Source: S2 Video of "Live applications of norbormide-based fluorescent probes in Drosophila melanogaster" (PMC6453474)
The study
The authors take two fluorescent dyes made by linking norbormide, a rat-selective toxicant, to a fluorophore (NRB MC009, green; NRB ZLW0047, red) and test how they behave in dissected, living third-instar Drosophila larvae, to see whether they could be used for live confocal imaging.

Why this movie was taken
It follows the red dye over time in body wall muscle; a companion movie does the same with the green dye. The larva is wild type for this purpose (w[1118]), opened along the dorsal midline and kept in HL3 saline. The only colour, red, is the fluorescence of NRB ZLW0047 (a BODIPY TMR derivative); there is no other marker. The methods give 1 µM as its usual working concentration, but the caption does not repeat it. Single panel, one confocal image every 5 s for about 5 min; the printed clock reads 00:10 min in the first usable frame and 04:25 min in the last. When the dye was added relative to the clock is not stated. Scale bar 20 µm.

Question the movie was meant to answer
Does the red signal in living larval muscle change during exposure to the dye, and if so, when and where?

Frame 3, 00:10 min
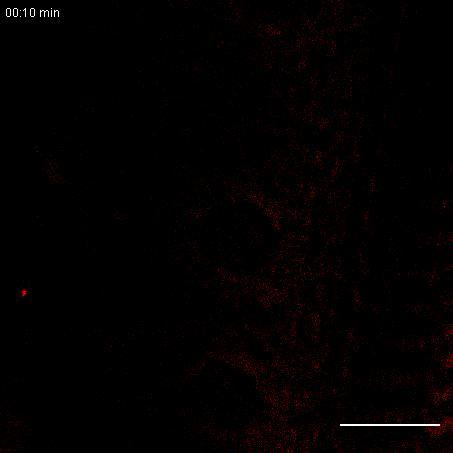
The specimen is living larval body wall muscle, in which each fibre is a single multinucleate cell. Its cytoplasm is packed with sarcomeres, mitochondria and sarcoplasmic reticulum (SR), the calcium store that drives contraction, and large nuclei lie near the fibre surface. Opening the larva exposes these fibres directly to the saline, so a small lipophilic dye such as NRB ZLW0047 can probably cross the plasma membrane and partition into internal membranes. In other work, norbormide probes labelled SR and mitochondria in rat artery myocytes and ER in fly larval muscle (PMC11083043); with no second marker here, the compartment cannot be assigned. The experiment asks whether, and where, the muscle accumulates this dye over minutes.

At 00:10 the muscle holds very little dye, and its signal emerges clearly only after brightening. The dye is already unevenly distributed: patchy cytoplasmic signal surrounds two rounded, dye-poor areas about 15 µm across, whose size and shape suggest nuclei that exclude it. Beside them, a few faint cross-bands already repeat about every 7 µm, so some dye is probably bound in sarcomere-aligned membranes, though autofluorescence could contribute. The region on the far side of the nuclei from the bands is almost unlabelled and may be poorly loaded muscle or lie outside the focal plane. An isolated bright spot there could be a dye aggregate. The unknown time of dye addition means this is not necessarily a pre-dye baseline.

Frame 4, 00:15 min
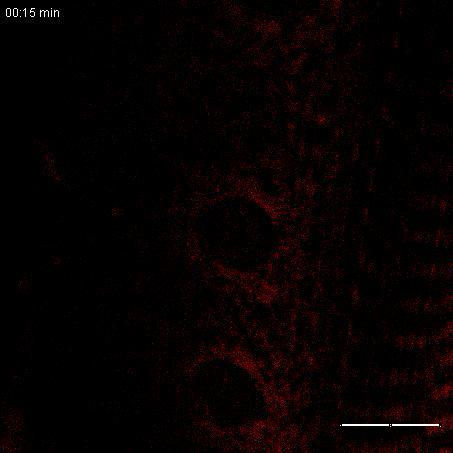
The muscle is starting to take up NRB ZLW0047 into its cytoplasm, while the nuclei continue to exclude most of it. In 5 s the faint cytoplasmic signal roughly doubles around the upper nucleus and in the bands, and the perinuclear rims become more continuous. Membranes rich in endoplasmic reticulum or nearby mitochondria would give this pattern. The absolute gain is small, and better-preserved detail after compression could explain part of it, so later frames must confirm uptake.

The striation is clearer: beside the nuclei, labelled cross-bands repeat about every 7 µm, so the dye is probably held in a compartment aligned with the sarcomeres, such as SR or rows of mitochondria. In other work, relaxed larval sarcomeres measure about 8.5 µm and can contract to about 4.5 µm (PMC9886281). These fibres may therefore be slightly shortened already, or tilted to the focal plane. The nuclei and the bands may belong to one fibre cut at different depths or to neighbouring fibres. The isolated bright spot has gone, which fits a drifting particle better than a stable muscle structure.

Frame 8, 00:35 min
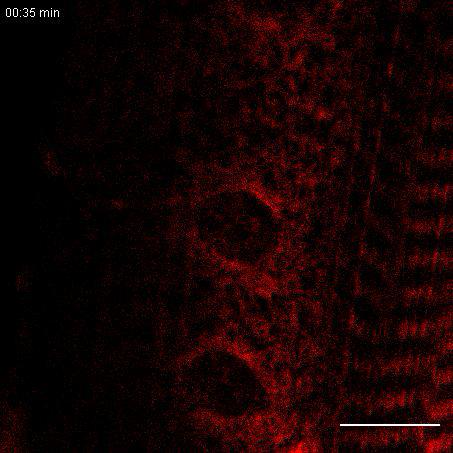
The muscle is now clearly accumulating NRB ZLW0047. Over 20 s the signal climbs step by step around both nuclei, through the cytoplasm between them and in the striated region, roughly tripling and confirming the uptake I suspected earlier. These places brighten together with their pattern preserved, which fits dye arriving from the saline and partitioning into existing membranes better than a focus shift or a structural change.

Near the nuclei, the dye now outlines a mesh with dark gaps about 1-2 µm wide, probably ER/SR or packed mitochondria wrapping around unlabelled organelles or myofibrils. Thin labelled lines also run along the fibre, across the bands, and may mark membranes between myofibrils or a fibre edge. The nuclei remain dye-poor; their interiors brighten faintly alongside the cytoplasm, which could be out-of-focus membrane.

The poorly labelled region on the far side of the nuclei gains weak signal too, so at least part of it is probably tissue. The tissue slides about 2 µm. The bands remain about 7 µm apart, but they and the two nuclei draw together by about 1%, too little by itself to separate slow shortening from a small tilt.

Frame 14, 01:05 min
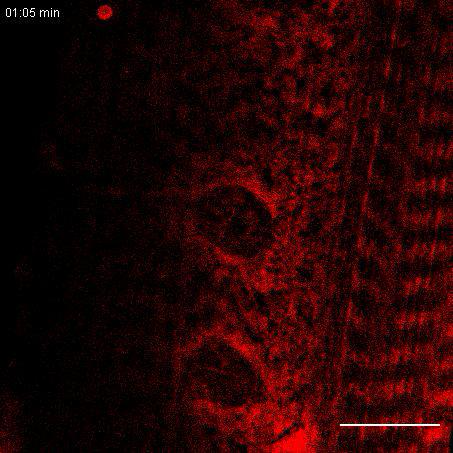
The muscle keeps accumulating NRB ZLW0047 over these 30 s, gradually rather than in a burst, and mainly in membranes it had already labelled. The perinuclear cytoplasm gains about a third, and the mesh and cross-bands about 70%. The contrast between bands softens a little as signal also rises between them, perhaps as the dye reaches weaker binding sites or from out-of-focus light. Fine lengthwise breaks within the bands suggest that dye sits between myofibrils, as expected for SR or mitochondria.

Both nuclei still hold less than half the signal of their rims; faint streaks in the lower one could be membrane just above or below it. A patch below that nucleus now nears saturation, but its identity is unclear. The weakly labelled region gains little, so uptake or focus is uneven.

The banded muscle also shortens slightly while it loads: the bands draw closer by about 2.5%, to 6.9 µm, and the nuclei approach each other by about 0.6 µm. Slow contraction or passive recoil of the opened body wall would do this; a tilt of the preparation could mimic it.

From 00:55 a labelled sphere about 3 µm wide moves several micrometres independently of the muscle; it is probably a free lipid droplet or dye aggregate in the saline.

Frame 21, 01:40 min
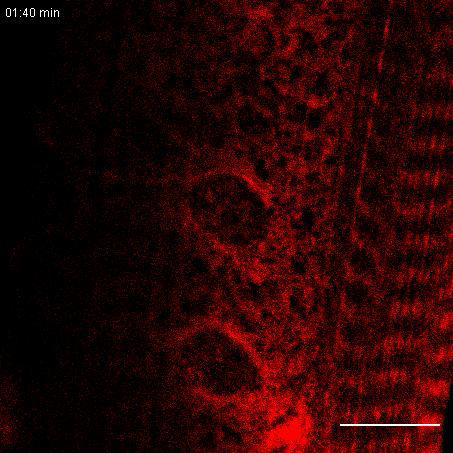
The muscle still holds NRB ZLW0047 in the same membranes, but uptake has slowed: over 35 s the perinuclear cytoplasm and cross-bands gain only about 5%, and the mesh between them about 10%. Dye binding may be nearing balance with supply from the saline, although bleaching or a slight focus change could mask further gain. The weakly labelled cytoplasm gains a little signal, so loading may be continuing there.

Rounded dye-poor gaps, about 2-4 µm wide, now stand out more clearly in the mesh and beside the lengthwise line. They could be unlabelled organelles or myofibril bundles, and a small depth shift probably reveals them better; new vacuoles are not demonstrated. Both nuclei remain dye-poor, and the lower one has lost its streaks, supporting membrane above or below it rather than entry into the nucleus.

The shortening continues and then stops. The bands close by another 2%, to about 6.8 µm, and the nuclei by about 1%, with almost no change after about 01:20. Since 00:15 the strongly labelled bands have closed by about 5%, far less than the range of a full contraction. Signs of shortening are weaker toward the poorly labelled side, so the fibre is moving unevenly as the preparation drifts 2-3 µm.

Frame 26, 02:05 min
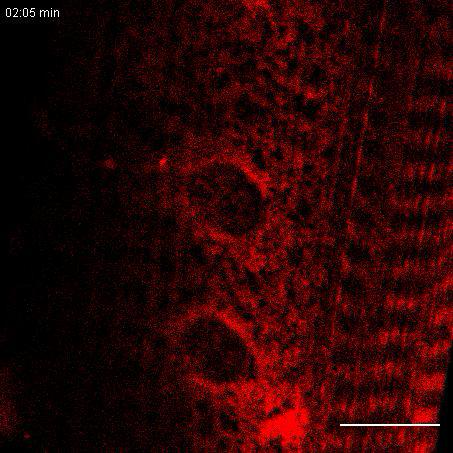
NRB ZLW0047 signal levels off in some parts of the muscle but still rises in others. Over these 25 s the mesh beside the nuclei and the cross-bands stay level, so supply from the saline probably roughly balances loss and bleaching there. The rim of the upper nucleus gains more than 10%, however, and the weakly labelled cytoplasm beyond it about 20-40%. That side may load more slowly, or a small change of depth may be bringing it into focus.

The rim of the lower nucleus looks sharper against a darker interior, so the dye is still largely excluded from the nucleus. The gaps beside the lengthwise line fade while the cross-bands become readable closer to it. The tissue has probably shifted slightly in depth, which argues against growing vacuoles.

The whole preparation slides 2-3 µm. Band and nuclear spacing hold, so shortening has stopped, but the bands lag about 1 µm behind the nuclei along the fibre, as if the tissue were shearing or its depth were changing.

A small bright particle lies over the upper nucleus at 01:55, has left it by 02:00 and is still close by at 02:05, moving several micrometres independently of the muscle; it is probably free debris or dye aggregate. A fainter spot in the poorly labelled region moves with the muscle and brightens with it, suggesting an attached structure of unknown identity.

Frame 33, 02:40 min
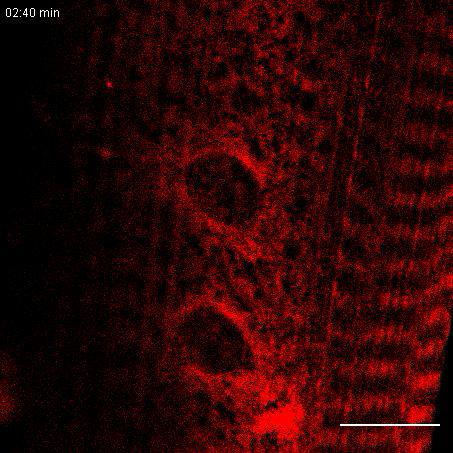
The weakly labelled side of the muscle is now where most of the NRB ZLW0047 signal is being gained: over 35 s its cytoplasm rises by about 20-40% and the rim of the upper nucleus by about 10%. The cross-bands barely change, and the mesh on the band side of the nuclei dims by about 4%. Opposite changes on the two sides suggest that the focal plane is moving through a curved fibre, although slower loading on the weak side could add to the gain. Both nuclei remain dye-poor, so longer exposure has not produced visible entry into them.

The weak cytoplasm now shows faint lengthwise lines crossed by bands, which supports striated muscle rather than empty saline. Oblique dye-poor slits also become clearer between the nuclei, probably through the same depth shift, since the nuclear rims persist.

The preparation slides about 2 µm and the bands remain roughly 7 µm apart, with no further shortening. They shift another 1.2 µm along the fibre relative to the nuclei, as shear or a changing depth would produce. A bright particle beside the upper nucleus travels about 18 µm away, averaging 0.5 µm/s, while the fainter spot stays with the tissue. It is probably free debris or a dye aggregate in the saline; its speed alone cannot exclude vesicle transport.

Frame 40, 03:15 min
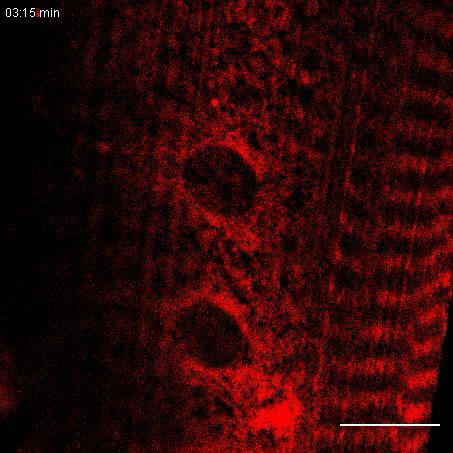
The muscle's NRB ZLW0047 signal keeps shifting between regions rather than holding at one level. Over these 35 s the weakly labelled cytoplasm gains another 15-20%, while the mesh on the band side loses about 8% and the near-saturated patch below the lower nucleus about 10%. The cross-bands and perinuclear membranes rise by only 3-4%. A slowly changing depth explains opposite trends better than dye uptake alone; bleaching alone would not brighten any region.

Both nuclei remain dye-poor. Beyond the fibre edge the saline stays dark beside strongly labelled bands. The dye is therefore probably concentrated by partitioning into membranes, although weaker fluorescence in water and the display's cut-off could add to the contrast. The oblique dye-poor slits between the nuclei persist in the same arrangement, which suits unlabelled organelles or myofibrils lying between labelled membranes better than newly forming vacuoles.

The tissue slides about 1.5 µm and the bands stay about 7 µm apart, so the fibres do not shorten further; the bands shift about 0.8 µm relative to the nuclei. The earlier bright particle continues toward the edge of the field, where a spot at 03:15 may be the same one. Another shows up above the upper nucleus at 03:10 and moves about 2.5 µm in 5 s. Movement independent of the tissue favours debris or dye aggregates in the saline over vesicle transport.

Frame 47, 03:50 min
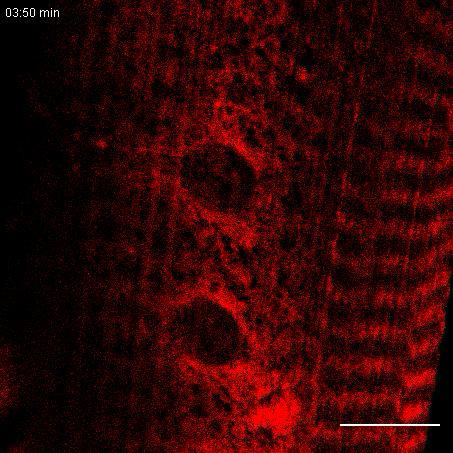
The cross-bands and perinuclear membranes of the muscle now hold nearly steady NRB ZLW0047 signal, while the weakly labelled cytoplasm gains a further 15-25% and the mesh on the band side loses about 6%. Lengthwise lines beside the nuclei become somewhat clearer. Together these changes fit a focal plane still drifting through the fibre, with slow loading of the weak side as the alternative. Both nuclei stay dye-poor, and their faint internal texture flickers without building up, so there is no sign of delayed entry. The preparation moves by less than about 1 µm and the bands remain about 7 µm apart, so the fibres show no further shortening.

The particle above the upper nucleus lingers there until 03:35, mostly moving 1-2 µm per 5 s, then appears about 5 µm nearer the nucleus at 03:40 if it is the same one. It keeps wandering to 03:50. Such irregular steps fit a free aggregate near the fibre surface, although a mobile organelle remains possible. A smaller particle beside the nuclei changes direction while moving about 3 µm per 5 s, then disappears, as expected of free debris. Another spot, in the upper cytoplasm, holds its place. It has been there since at least 00:35 and stands out more as its surroundings dim, so it is a fixed structure of unknown identity.

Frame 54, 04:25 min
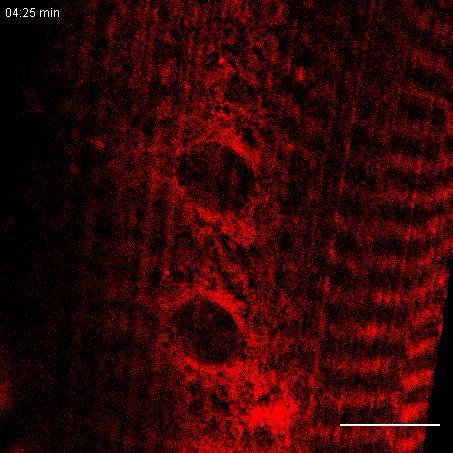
The muscle ends the movie with most of its NRB ZLW0047 in the membranes labelled from the start, but without a single common plateau. Over these 35 s the cross-bands stay nearly level, the rim of the upper nucleus gains about 6% and the weakly labelled cytoplasm about 12-16%, while the mesh on the band side dims slightly. Over the whole recording, the strong labelling builds mainly in the first minute or so. After that the bands rise only slowly, the mesh loses about a fifth of its peak, and the initially weak side roughly triples from 01:05. Late depth change and slower loading cannot be separated there.

The nuclei stay dye-poor; the lower one shows a fuller outline, probably from a small depth shift. ER/SR and mitochondria remain the likely compartments, but no marker separates them. With bands still about 7 µm apart, the fibres keep the slight shortening of the first 80 s without adding to it; sampling every 5 s could miss brief twitches.

The spot in the upper cytoplasm keeps its place relative to the tissue, supporting a fixed structure. Nearby, a smaller spot shifts roughly 2-5 µm between sightings and changes direction; it is probably the wandering particle seen earlier, which favours a free aggregate, although a mobile organelle remains possible. One cross-band gains a bright patch from about 04:10, perhaps a local focus change.

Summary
Larval body wall muscle fibres are multinucleate cells packed with myofibrils, mitochondria and sarcoplasmic reticulum (SR). After dissection, NRB ZLW0047 can reach them from the saline and probably crosses the plasma membrane to partition into internal membranes. At 00:10 the muscle carries only faint, patchy signal around two dye-poor nuclei, with a trace of cross-bands. By 00:35 the perinuclear rims, a cytoplasmic mesh and cross-bands about 7 µm apart are clearly labelled. They brighten further to 01:05, then uptake slows.

After about 01:40 the regions diverge. The cross-bands rise only about 10% to the end, the rim of the upper nucleus by more than a third, and the initially weak cytoplasm on the far side of the nuclei two- to threefold. The mesh on the band side dims by about a fifth. Opposite trends suggest a changing depth in a curved fibre, perhaps with slower loading on the weak side. The nuclei remain dye-poor. During loading the bands and nuclei draw about 5% closer, mostly by 01:20; later the bands shift about 3.5 µm along the fibre relative to the nuclei. ER/SR and mitochondria are the likely compartments, unresolved without markers.

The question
Yes, the red signal changes, but the movie answers the question only partly. The muscle brightens mainly between 00:10 and about 01:05 (compare 00:10, 00:15, 00:35 and 01:05), in perinuclear membranes, mesh and cross-bands. From 01:40 to 04:25 the bands change little, the weak cytoplasm and upper perinuclear rim keep gaining, and the mesh falls. The nuclear interiors brighten faintly with the cytoplasm in the first minute, to less than half the rim signal, and then hardly change, which fits out-of-focus membrane better than entry.

The early rise across several regions, with their pattern preserved, supports dye uptake. The late regional changes are less secure. Since the time of dye addition is unstated, 00:10 is not a certain baseline and the true delay is unknown. Focus drift, bleaching, near-saturated areas and the lack of an undyed control prevent firm kinetics.

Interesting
1. The dye repeats once per roughly 7 µm, with fine lengthwise breaks, so its compartment is probably ordered with the sarcomeres. I am fairly sure of the alignment, unsure whether it is SR or mitochondria. Other work reports that norbormide probes label ER in fly larval muscle, and that the green one favours mitochondria and ER in larvae (PMC11083043). Co-imaging with SR, mitochondrial and Z-disc markers would separate these.

2. A patch below the lower nucleus becomes the strongest signal, near saturation by 01:05. It dims by about a fifth after 01:40 but is still the brightest region at 04:25. It could be dense perinuclear ER, clustered mitochondria, or an attached non-muscle structure such as trachea or nerve. Its persistence is clear; its identity is a guess. A z-stack at lower gain with organelle, neuronal and tracheal markers would test this.

3. The banded muscle shortens by about 5% while it loads, from about 7.1 to 6.7-6.8 µm per band, and does not shorten further. Relaxed larval sarcomeres are about 8.5 µm and can contract to about 4.5 µm (PMC9886281), so this is far from full contraction. In other work norbormide constricts rat peripheral arteries irreversibly (PMC11083043), but the change here could be passive recoil of the opened body wall, slow contraction or tilt. Parts of the muscle in the companion movie with the green dye also show closing bands, but neither movie has an undyed control. I am confident of the closer spacing, not of its cause, and brief twitches could be missed. Faster imaging in three dimensions with a spectrally separate calcium reporter, vehicle control and parent norbormide would test it.

